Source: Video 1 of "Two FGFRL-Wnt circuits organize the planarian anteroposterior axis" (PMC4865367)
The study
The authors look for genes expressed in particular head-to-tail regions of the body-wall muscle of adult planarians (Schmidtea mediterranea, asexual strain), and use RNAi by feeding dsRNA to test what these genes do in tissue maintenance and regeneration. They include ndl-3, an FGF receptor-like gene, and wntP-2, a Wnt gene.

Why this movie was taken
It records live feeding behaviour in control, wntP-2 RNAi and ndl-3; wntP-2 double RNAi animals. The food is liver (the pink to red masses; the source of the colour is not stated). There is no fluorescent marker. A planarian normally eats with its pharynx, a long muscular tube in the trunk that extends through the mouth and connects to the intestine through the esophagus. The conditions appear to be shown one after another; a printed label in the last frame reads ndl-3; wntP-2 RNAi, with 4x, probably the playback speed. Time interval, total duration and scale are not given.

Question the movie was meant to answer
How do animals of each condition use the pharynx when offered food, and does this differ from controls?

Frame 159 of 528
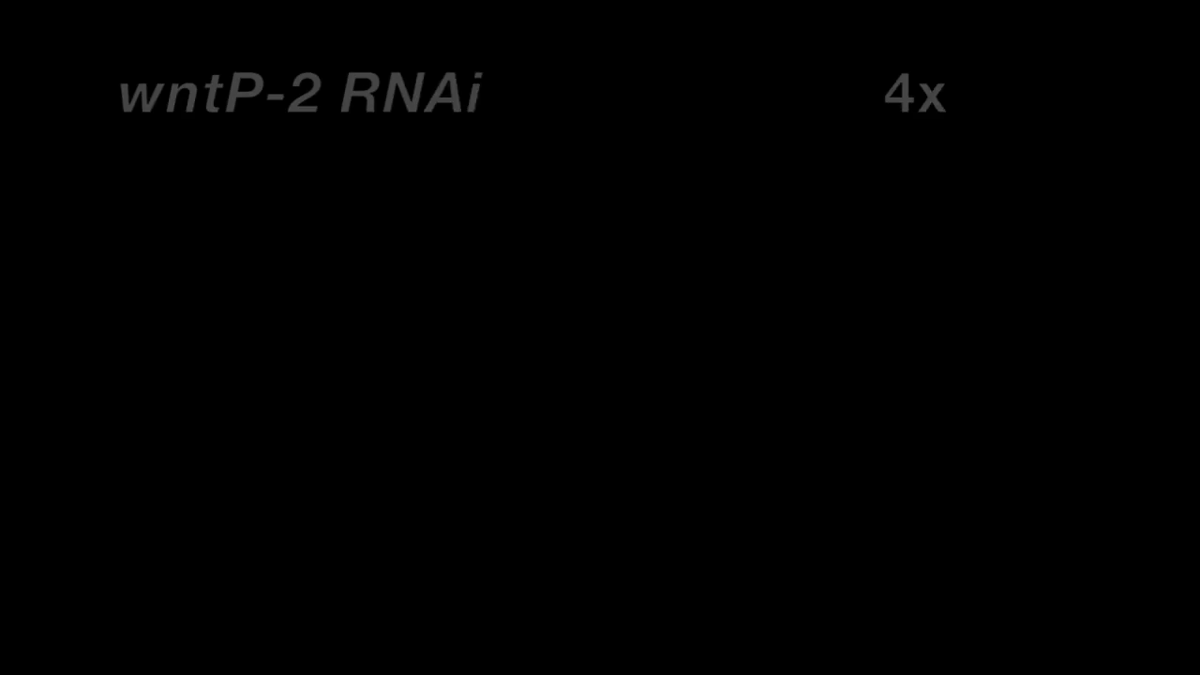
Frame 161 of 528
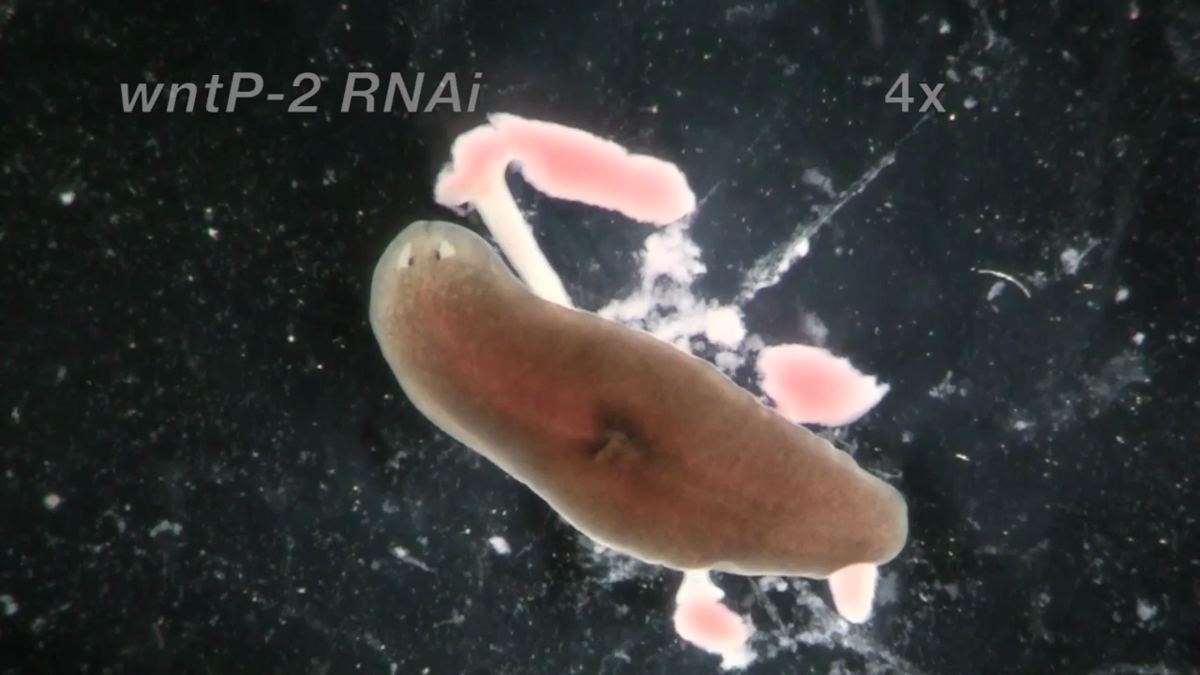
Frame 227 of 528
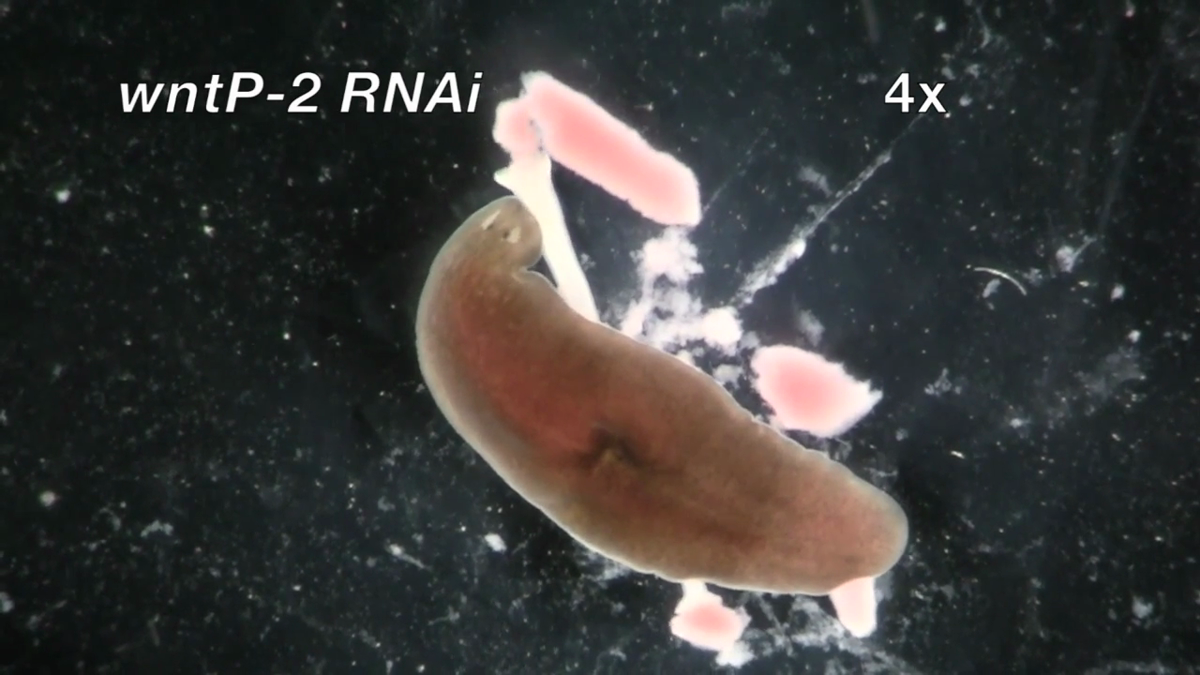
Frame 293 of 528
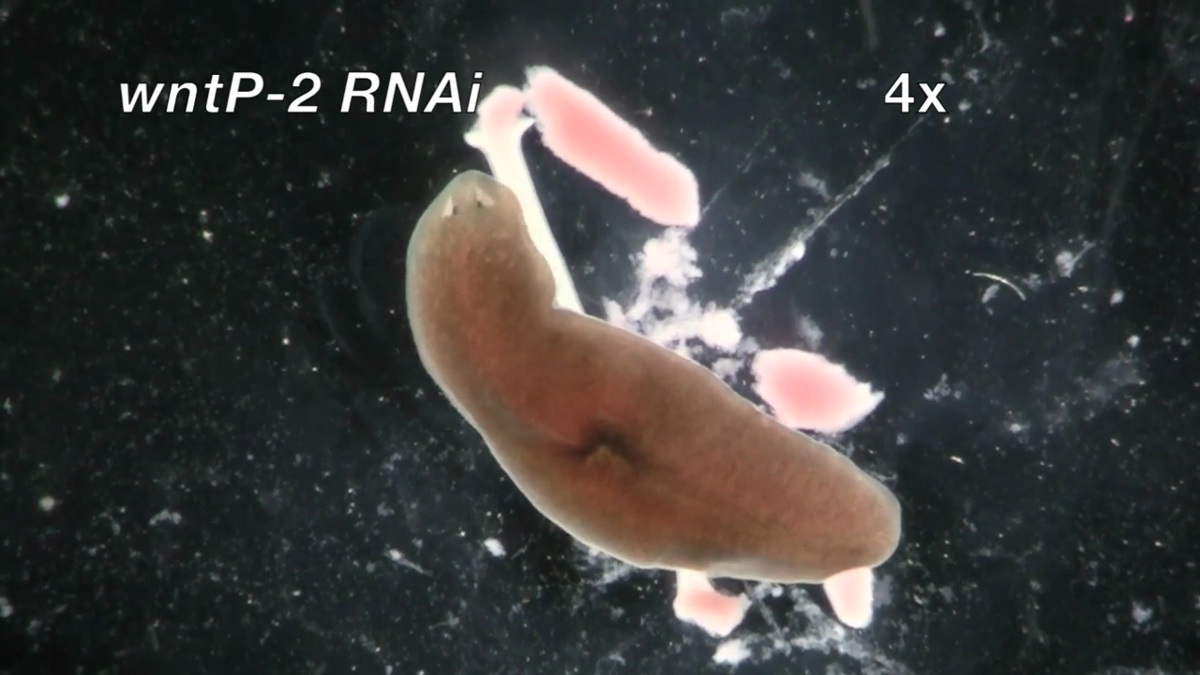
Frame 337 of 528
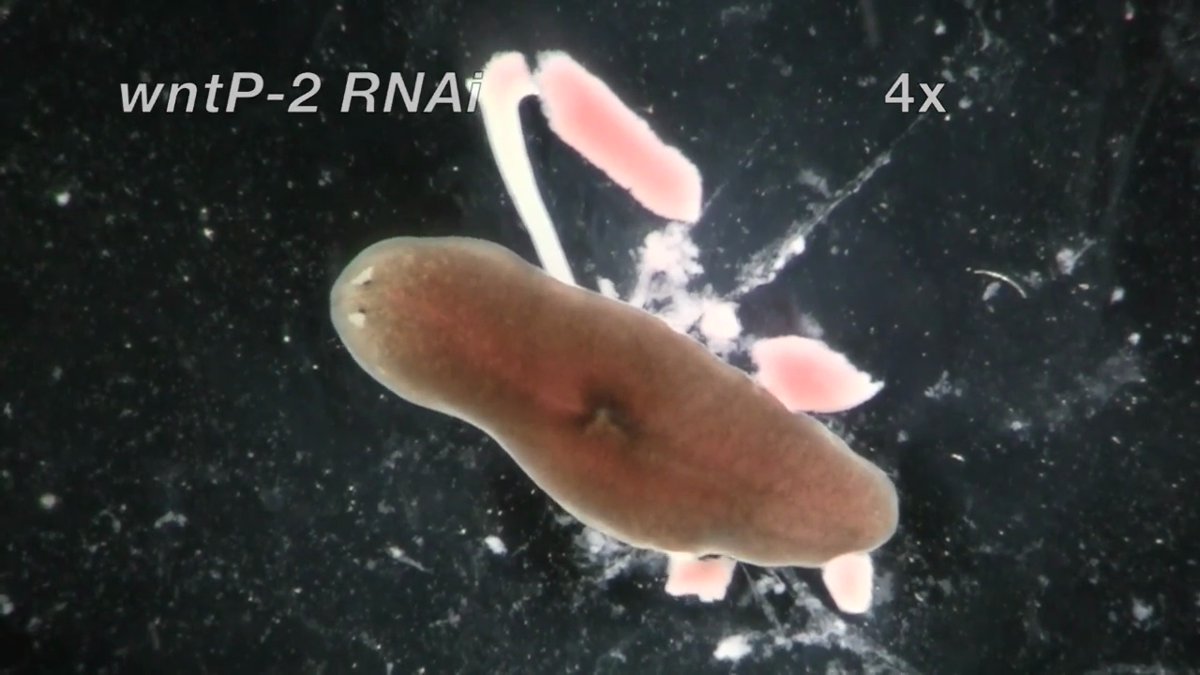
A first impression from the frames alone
An extra, more posterior pharynx appears able to swallow and haul food while the forward one holds its own food. Seen: a smooth tube on the right reaches liver beside the head. A short pale neck on the rear left flank passes food tint toward the body, then repeatedly pulls its liver piece in and lets it out. Inference: the neck is an additional muscular feeding tube. Its behaviour shows function, which organ counts in fixed tissue alone could not. Its base and mouth are hidden, so its connection to the gut is unproven.

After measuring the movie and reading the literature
Worm's second feeding tube swallows food by itself
In one flatworm with the Wnt gene wntP-2 silenced, an extra throat at the rear takes in liver and pulls its food toward the body while the front throat holds other food, as the source paper already reports.

What cannot be tested comes first. The clip shows one wntP-2 RNAi worm from above, with no dye, so the mouth and gut connection of its rear tube are unseen. In the one double-RNAi worm the second tube extends, bends and withdraws but is not seen to eat. Claims here concern the single wntP-2 animal.

A normal planarian eats through one pharynx, and the fully visible control shows one. The wntP-2 worm has a long tube on the right reaching liver by the head and a short rear neck on the left fixed to a small liver lump. The rear neck behaves as a pharynx. Its flared lip spreads and narrows on the food. A lumen opens, a pink front climbs to the body edge, and the neck whitens again. Two clean boluses occurred, near frames 195 and 248. Their fronts reach positions nearer the body progressively later, while the tail food cone shows no pulse in the same band.

The neck also hauls. Food moved bodyward in 7 of 7 pull-ins picked from the trace. In two, outward motion of the body edge makes up nearly half of the gap change. In the three large ones, food moved 14-23 px while the edge moved 4 px or less. The lump shrinks, but debris loss prevents using this to measure intake.

One detail needs correcting: the front tube does not merely hold food. It carries two pink pulses, near frames 171 and 193, and is then pale wherever visible. A similar pulse is seen by eye in the double-RNAi worm's front tube, so the sign is that of ordinary swallowing.

A gut connection is inferred from the paper's stains of other animals, where ectopic pharynges always joined the intestine through an esophagus. Figures 4 and 4-supplement 1 add expression data but no feeding data.

None of this is new. The abstract says secondary pharynges 'independently extended and ingested food', and the results call them functional in wntP-2 RNAi animals, citing this video. PMC4865369 independently reports feeding through duplicated pharynges in ptk7; wntP-2 RNAi worms, with a movie. What is left is the timing of a few events in one worm. A front tube that falls quiet while the rear one keeps working fits local control of swallowing, but with two swallows per tube, one pair nearly coincident, and a partly hidden front tube, it is not shown. The finding is real, correctly read in its main point, and already published.

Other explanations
1) Passive strand of liver or mucus, about 2%. For: food sticks at the tail, and in 2 of 7 pull-ins edge motion gives nearly half the gap change. Against: lip, lumen, travelling pink front, three large pull-ins with near-still edge. 2) One folded or branched pharynx, about 1%. Against: opposite flanks, different levels, different activity times. 3) Another worm beneath, <1%: no second body seen. 4) Colour or compression artefact, about 1%. Against: ordered arrival times by depth and a flat tail-cone band. 5) Sub-claim that the front tube only holds food: not correct before frame 205, when it carries 2 pulses. 6) Tail cone held by a third, hidden pharynx: cannot tell; no neck, no pulse, area roughly constant, so trapped food is likelier.

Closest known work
PMC4865367 (source, opened in passages): same animal, video and conclusion. PMC4865369 (Lander & Petersen 2016, opened in passages) is the nearest independent paper: in ptk7; wntP-2 RNAi animals the duplicated pharynx 'could obtain food', with Fig. 2D and a Video 1 of both pharynges feeding on liver paste. Same: extra functional pharynx after wntP-2 loss. Differs: ptk7 also silenced; no event timing in the passages read. PMC3985184 (abstract only, not opened): pharynx amputation with feeding as readout. Left as new: only event timing in one animal.

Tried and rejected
Drift as the cause of hauling: corrected, too slow. Body movement alone: rejected for the 3 large pull-ins, but a real contributor in 2 of the 7. Counting every neck redness peak as a swallow: rejected; only 2 are clean. Automatic redness traces of the double-RNAi front tube: failed twice (thin band; 35% of positions valid), so that comparison is by eye only. Real-time rates: not attempted, as the frame interval is not stated. Statistical test of independence of the tubes: not possible with 2 events per tube.

